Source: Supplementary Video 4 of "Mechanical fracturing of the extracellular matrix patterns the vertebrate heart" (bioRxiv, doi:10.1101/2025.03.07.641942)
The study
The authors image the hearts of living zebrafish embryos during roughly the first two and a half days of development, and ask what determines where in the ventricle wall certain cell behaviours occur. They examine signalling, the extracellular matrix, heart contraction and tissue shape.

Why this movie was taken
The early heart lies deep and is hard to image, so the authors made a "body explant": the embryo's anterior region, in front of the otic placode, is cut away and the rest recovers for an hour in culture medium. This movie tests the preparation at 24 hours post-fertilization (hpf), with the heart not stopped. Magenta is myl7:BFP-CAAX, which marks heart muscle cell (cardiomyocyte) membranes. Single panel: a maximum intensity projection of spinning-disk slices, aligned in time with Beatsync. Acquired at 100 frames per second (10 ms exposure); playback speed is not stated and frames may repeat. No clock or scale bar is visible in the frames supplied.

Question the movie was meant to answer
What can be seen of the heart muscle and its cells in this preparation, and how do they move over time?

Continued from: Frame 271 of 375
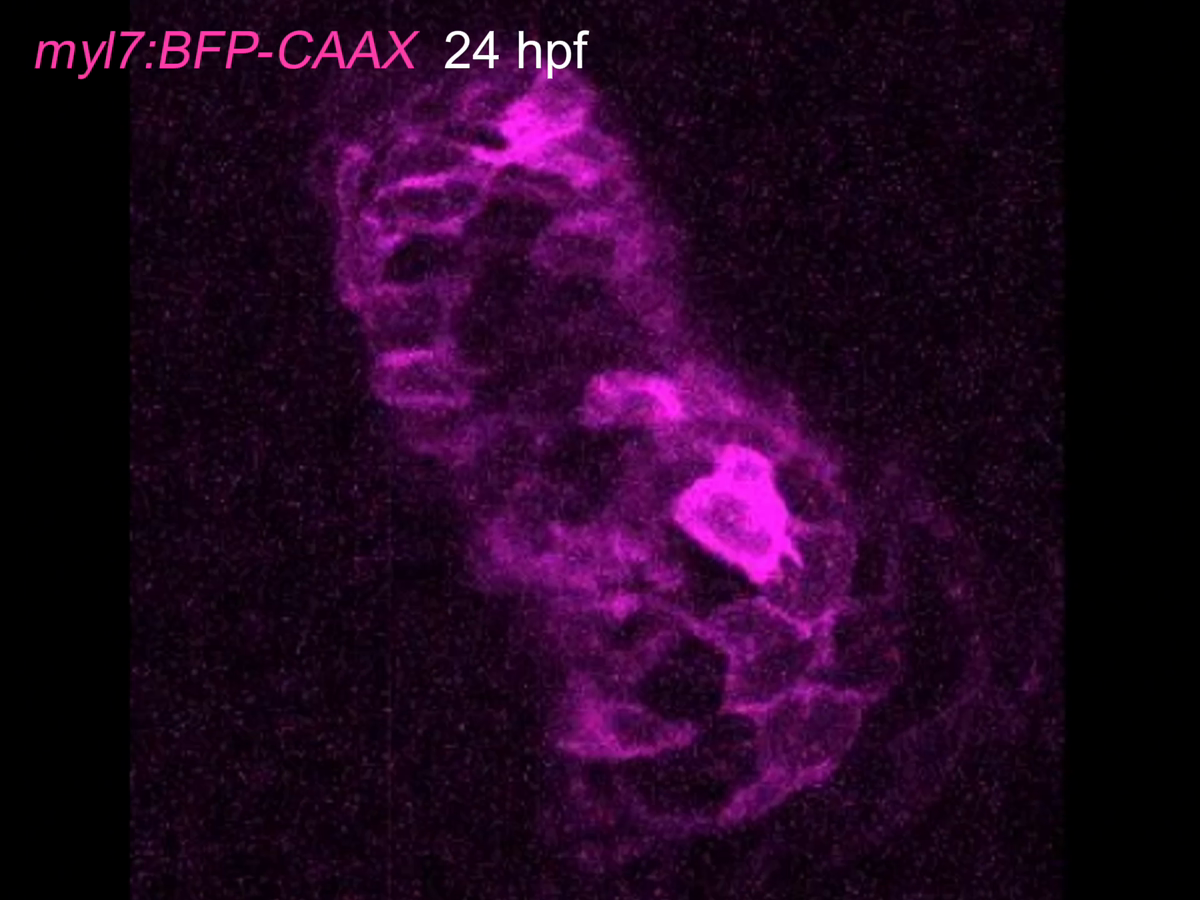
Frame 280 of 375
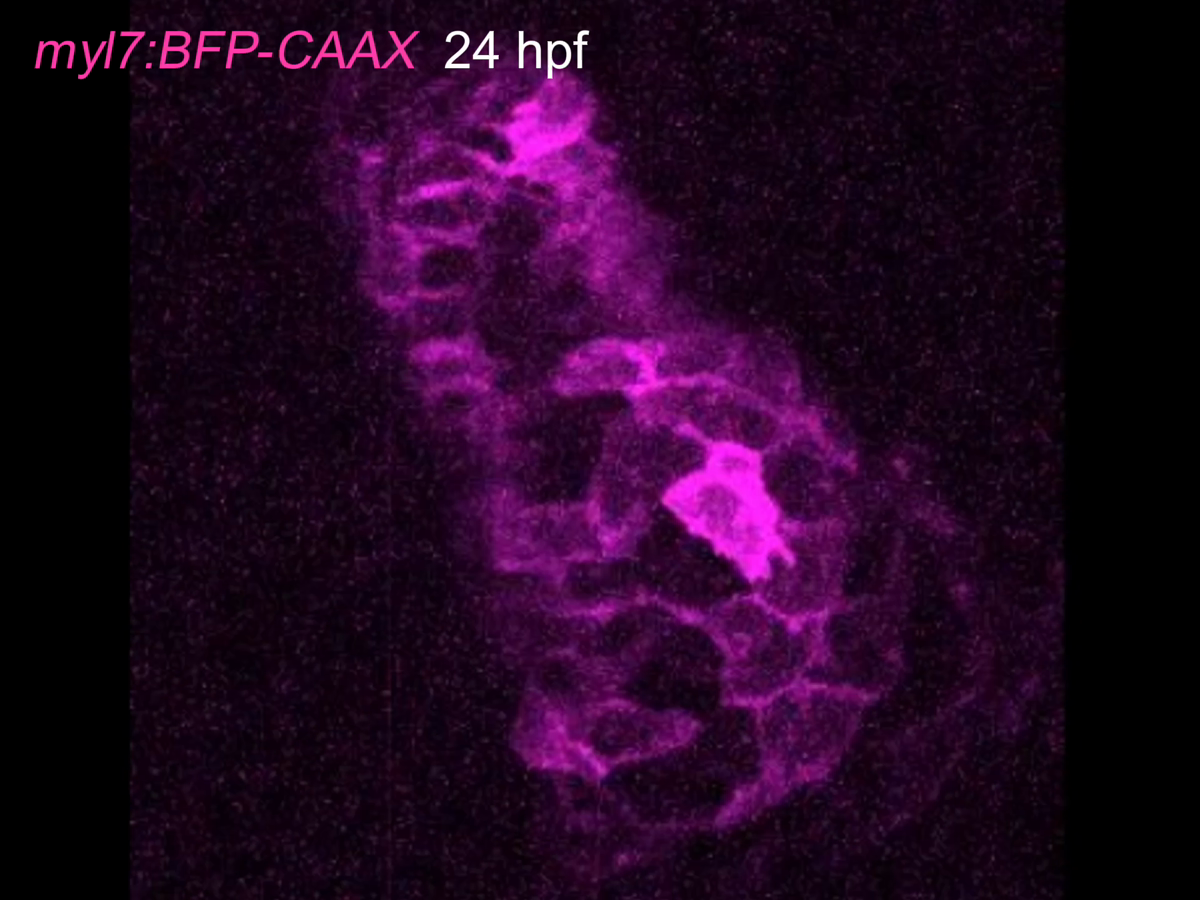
The wave moves into the narrow end while the middle relaxes, with the two phases overlapping. In the narrow end, both walls draw inward and the interior narrows. Cardiomyocytes along the row shorten across the wall, and the cell opposite blurs into its side, probably through myosin shortening plus some tilt. The dark-centred cell is only slightly smaller and rounder, so its closure is incomplete.

The middle's recovery starts with its dark patch widening and the strongly labelled cardiomyocyte's thin extension reappearing, both while the bright cell is still a compact arc. That cell then opens into an oval outline, and a faint, elongated cardiomyocyte emerges beside the patch, as expected if falling calcium lets the wall recoil and flatten. This cell's membrane forms one of the patch's straight edges, so those edges need not mean that the patch is itself a cell.

The wide end's wall moves back out to its resting outline, probably by recoil, while its polygons keep their neighbours.

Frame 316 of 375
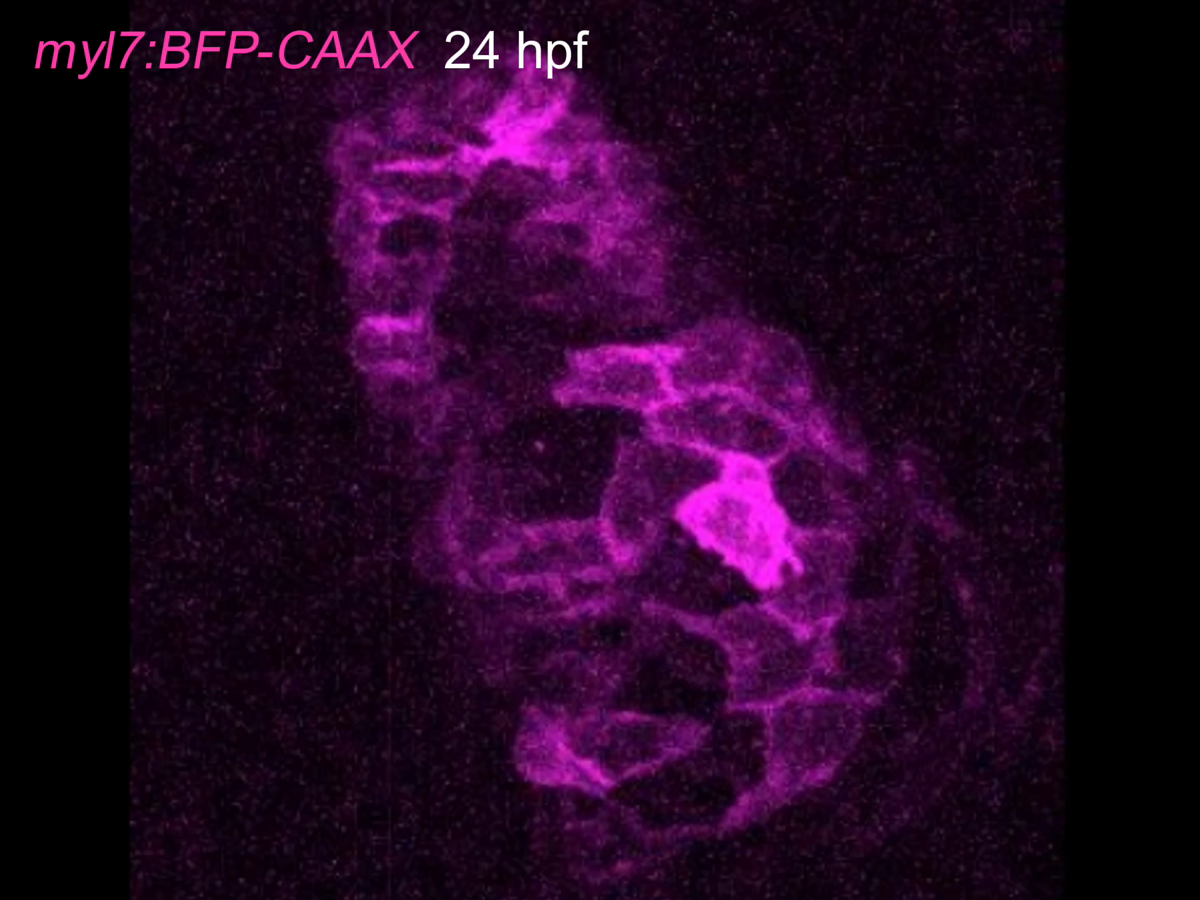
The replayed beat ends in the narrow end, where cardiomyocytes finish contracting and relax one after another while the wide end rests. The dark-centred cell shrinks to a slit and almost disappears midway, then reopens into a clear oval. Its neighbour in the row, nearer the middle, is already regaining separated borders when the dark-centred cell is most closed. This stagger within one wall fits calcium falling first in cells the wave reached first, although tilt could shift the apparent timing.

The middle wall moves outward before the dark-centred cell reopens, probably through recoil as myosin releases and perhaps refilling. The dark patch again merges with the widening interior while the elongated cardiomyocyte beside it keeps its outline, further favouring interior over a weakly labelled cell.

The strongly labelled cell settles slightly toward the wide tip, its extension still joined to neighbouring borders, and the polygons beyond it stay broad. Within the cycle the cells show no visible rearrangement; the exact return to the between-beat shape is built into the replay.

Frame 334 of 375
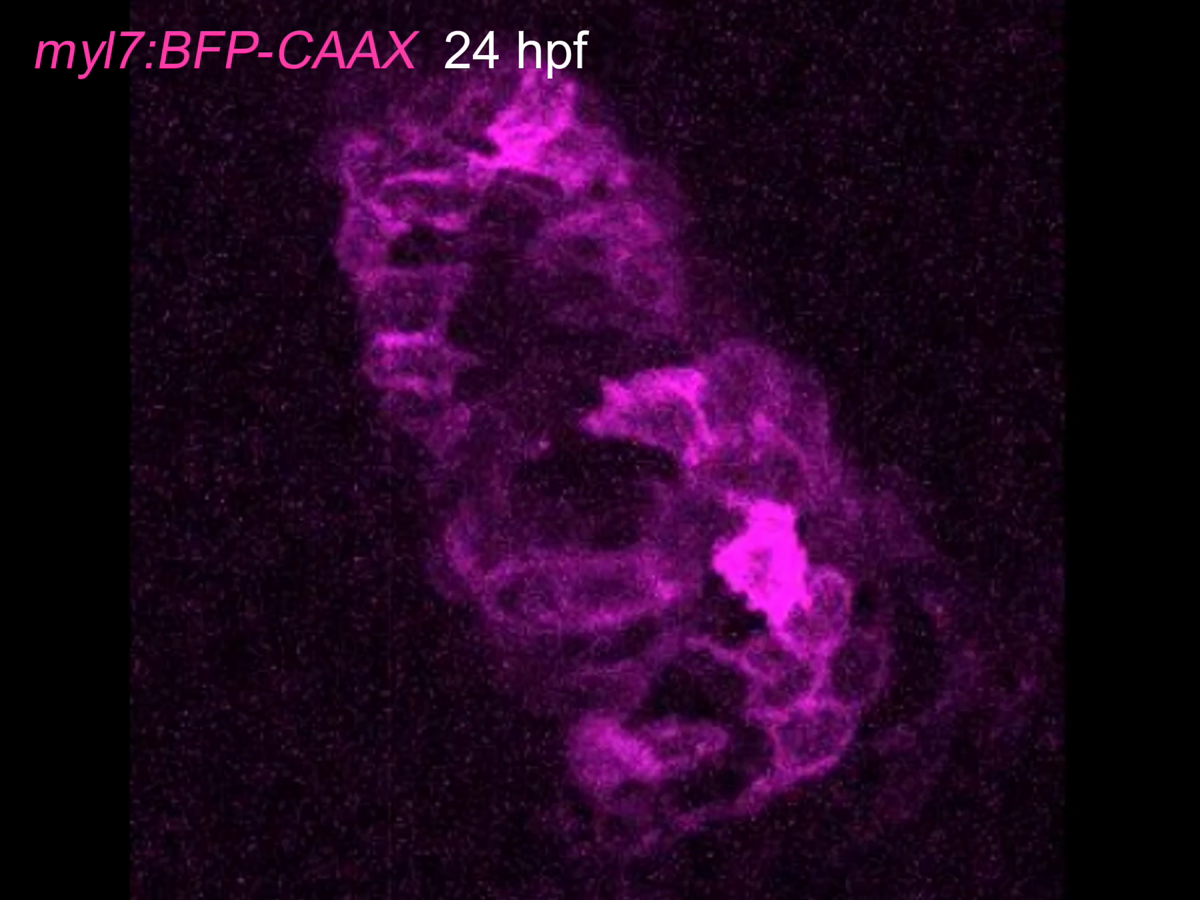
In the fifth showing of the beat, contraction starts at the wide end and is already spreading past the strongly labelled cardiomyocyte toward the middle. After a nearly still start, the cells beyond that cardiomyocyte narrow while it is drawn toward them, its edge smoothed at least partly by its fast movement. It then compacts and turns jagged as they bunch into small, rounded outlines, consistent with calcium-triggered myosin acting first nearer the tip. On its other side, the neighbouring polygon shrinks and blurs late, perhaps as activation reaches it, though tilt or motion blur could also hide its borders.

The middle is carried toward the wide end: its interior rounds out and the spindle-shaped outline lengthens, probably passively. Narrow-end cells shift the same way, with the dark-centred one still open.

One cycle holds 25 distinct images, each shown for about three frames, and this is the same set seen before. The directional sequence within the cycle stands, but regularity and beat-to-beat variation cannot be read from it.

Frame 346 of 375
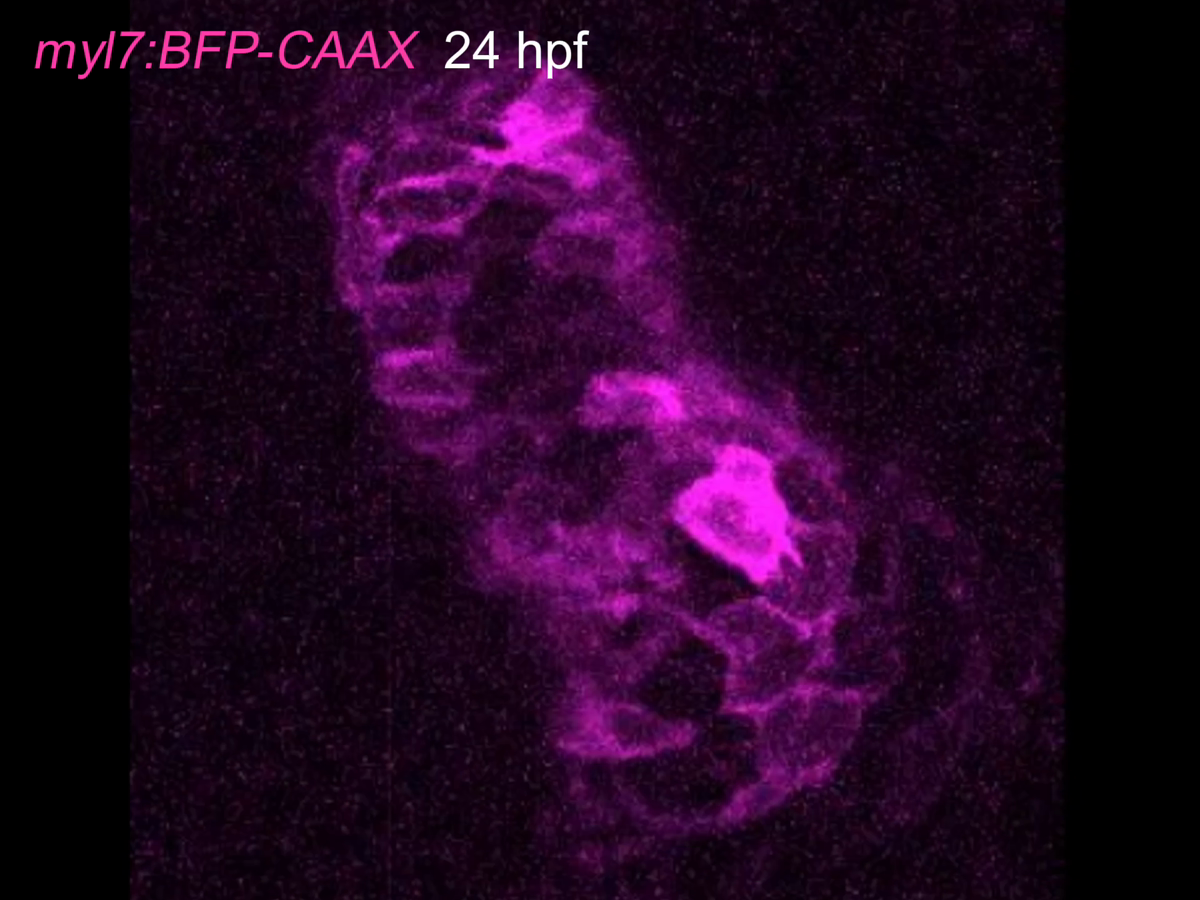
Contraction moves from the wide end into the middle while the muscle behind it relaxes. The cell next to the strongly labelled cardiomyocyte on its middle-facing side briefly shows a small, rounded outline before its borders blur, which supports my earlier guess that activation was reaching it. The spindle-shaped outline shortens or splits early and then blurs into its wall, whereas the bright middle cell compacts progressively to a small arc as the interior nearly closes. Calcium-triggered myosin activation spreading between coupled cells would give the overall order, although folding may exaggerate the closure.

Both walls of the wide end recover together. Crowded cells reopen into broad polygons, the strongly labelled cell slides back and broadens with a dimmer centre, and across the tube a compact, blurred cell flattens into a clear almond outline, probably through myosin release and recoil. The narrow end's dark-centred cell opens slightly, probably stretched passively. Because this is the same reconstructed beat, the match to earlier cycles is not independent evidence of reproducibility.

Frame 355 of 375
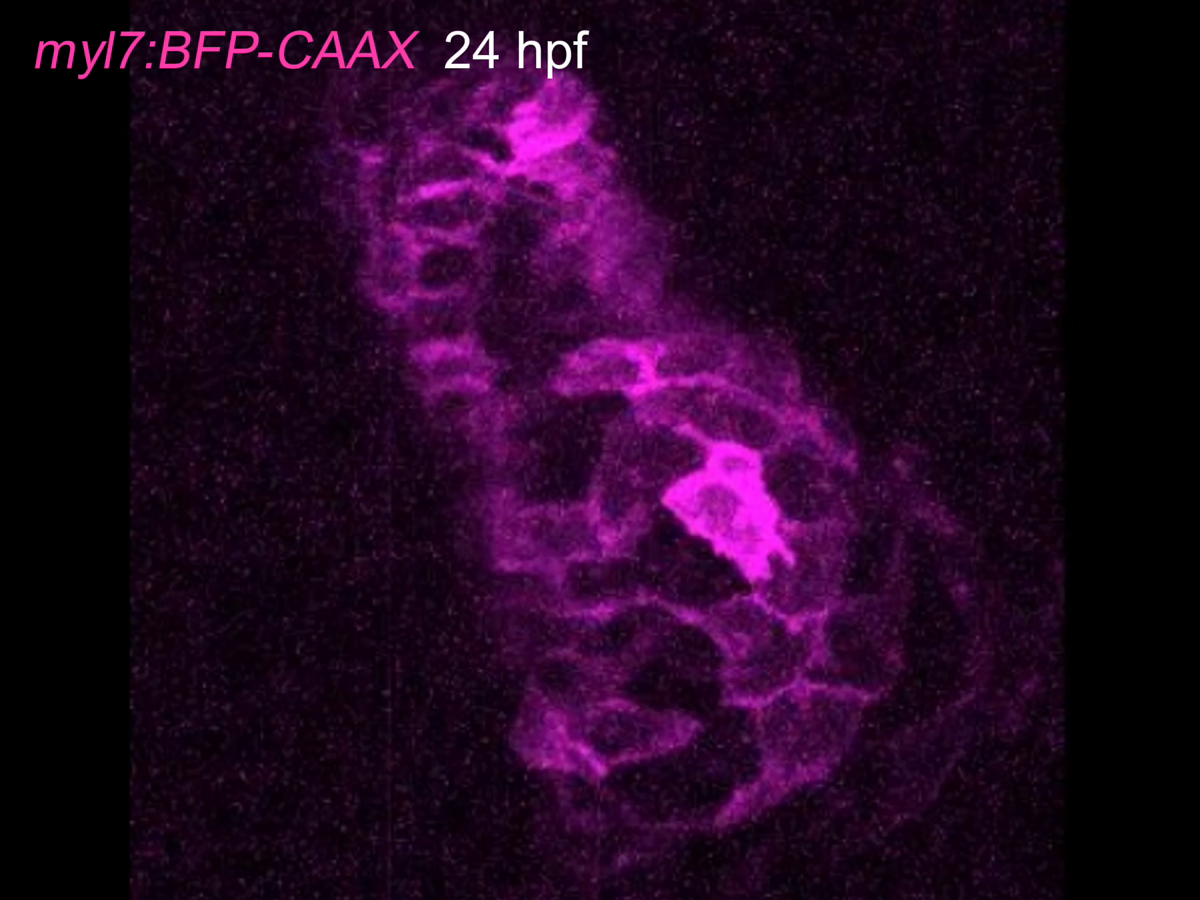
Contraction passes into the narrow end while the middle relaxes. In the narrow end, the cell opposite the row blurs into its wall first. The row then moves inward, with its cells shortening across the wall and the dark-centred one becoming smaller and rounder but still open, probably through myosin shortening plus some tilt.

Both sides of the middle recover as this builds. The strongly labelled cardiomyocyte's extension returns first, while the bright cell is still compact. The interior then widens, and long, flattened cells emerge between that extension and the outer wall, with the extension lying along their borders, as expected of membrane stretched at a contact. Last, the bright cell opens into an oval and the blurred wall opposite regains cell outlines, probably as falling calcium lets folded muscle recoil and flatten. The wide end's wall moves out to its resting outline and its almond-shaped cell lengthens, as recoil would produce. As the same reconstructed beat, this clarifies order within a cycle rather than confirming rhythm.

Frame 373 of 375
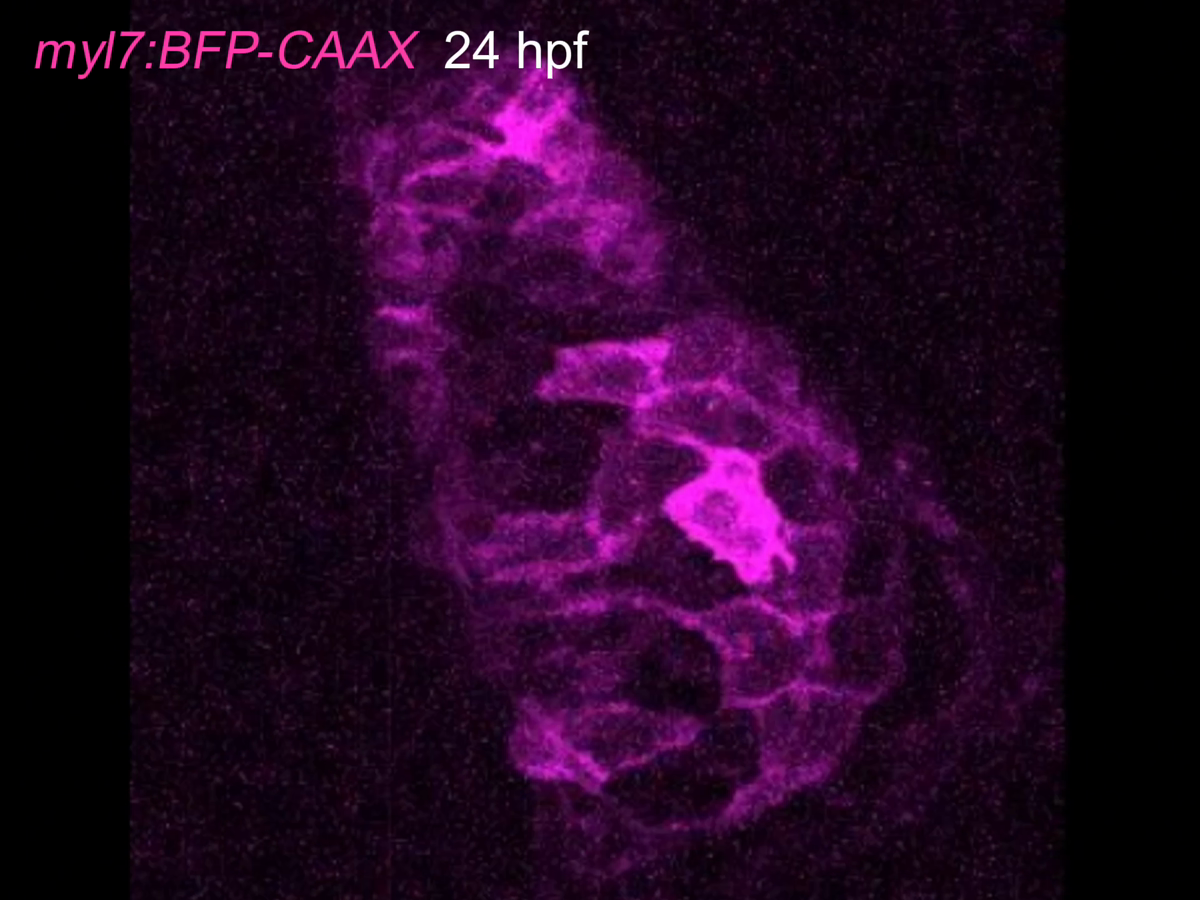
The contraction reaches its last stretch, the far narrow end, while the muscle behind it relaxes and opens. The dark-centred cardiomyocyte shrinks steadily to an almost closed gap and is carried toward the tip, probably by myosin shortening there, with tilt adding to the closure. Its neighbour nearer the middle is already relaxing: its borders separate and move outward with the wall, so recovery again follows the wave along a single row. Across the tube, cells that had blurred into their wall begin to regain rounded outlines.

The middle wall keeps retreating and the interior beside it widens. The bright cell stretches from an oval into an angular polygon, as expected when falling calcium frees the wall to recoil or refill. The strongly labelled cell and the wide end barely change, apparently resting.

The movie stops here with the narrow end still contracted. The cycle's first image, frame 1, follows this phase after a slightly larger step in the narrow row, so its blurred narrow end was probably contracted muscle as well as depth, and narrow-end broadening soon after was relaxation.

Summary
In this 24 hpf body explant, whose head was removed while the heart stayed in the body, the heart muscle works as a coupled tube of cardiomyocytes that contracts in a wave from the wide end to the narrow end. Wide-end cells shrink from broad polygons to small, rounded outlines (about frames 22–36). The middle walls then draw inward while the wide end reopens (37–48), and the narrow end closes last, its far tip still tightening after the middle has recovered (46–78). The wave takes more than half of the cycle to cross the tube. The direction fits the wide end being venous: in intact 24 hpf embryos calcium activation travels slowly from the sinus venosus to the outflow tract (PMC2430899), and another 24 hpf heart in this study (Supplementary Video 5) also narrows first at its wide base. No anatomical marker confirms it here. Calcium-triggered myosin shortening passed on through junctions, then recoil of wall and cardiac jelly, probably drives the cycle; neither was imaged. Followed cells deform reversibly and keep their neighbours. The 375 frames are one reconstructed beat of 25 distinct images, each held for about three frames and shown five times; even the background grain repeats. Frame counts do not give the true beat rate.

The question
Partly answered. The movie clearly shows that the heart muscle still contracts in this preparation and that many individual cardiomyocytes can be followed by their membranes, especially the strongly labelled cell, its polygonal neighbours and the row in the narrow end. Frames 31, 43, 52 and 94 show the order of movement: wide end, middle, then narrow end, with relaxation following. Visibility is uneven: narrow-end and folded walls blur, fast movement softens cell edges, a long outline in the middle may be two cells, and the projection mixes true shortening with tilt. The movie cannot establish rhythm, beat-to-beat variation, full cell volume or normal function, because it shows a single replayed cycle and no intact heart beside it.

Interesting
First, the strongly labelled cardiomyocyte is carried toward the tip and lengthens slightly, by under a tenth, before it compacts (28–36). Earlier-activated muscle may tug the next cells, which could influence their force, although movement during imaging could exaggerate the lengthening. Low to moderate confidence; combine a calcium reporter with 3D cell tracking and local contraction block.

Second, this cell has a persistent jagged edge and forked spike at rest (1, 94). The edge smooths only in images where the cell moves fast and is jagged at the turning point (34–36), so blur is the simplest reason for the change. The spikes could mark contacts or folded membrane. Low confidence; stop the heart and image N-cadherin and actin in mosaically labelled cells.

Third, the wide end reopens as the narrow end begins contracting (52, 133, 280, 355), but its wall returns to its resting outline without clearly swelling past it. Recoil alone could do this, so there is no sign here that displaced fluid or jelly distends relaxed muscle. The return is fairly certain, its cause uncertain; track particles in the lumen, label endocardium and jelly, and repeat after hyaluronidase.

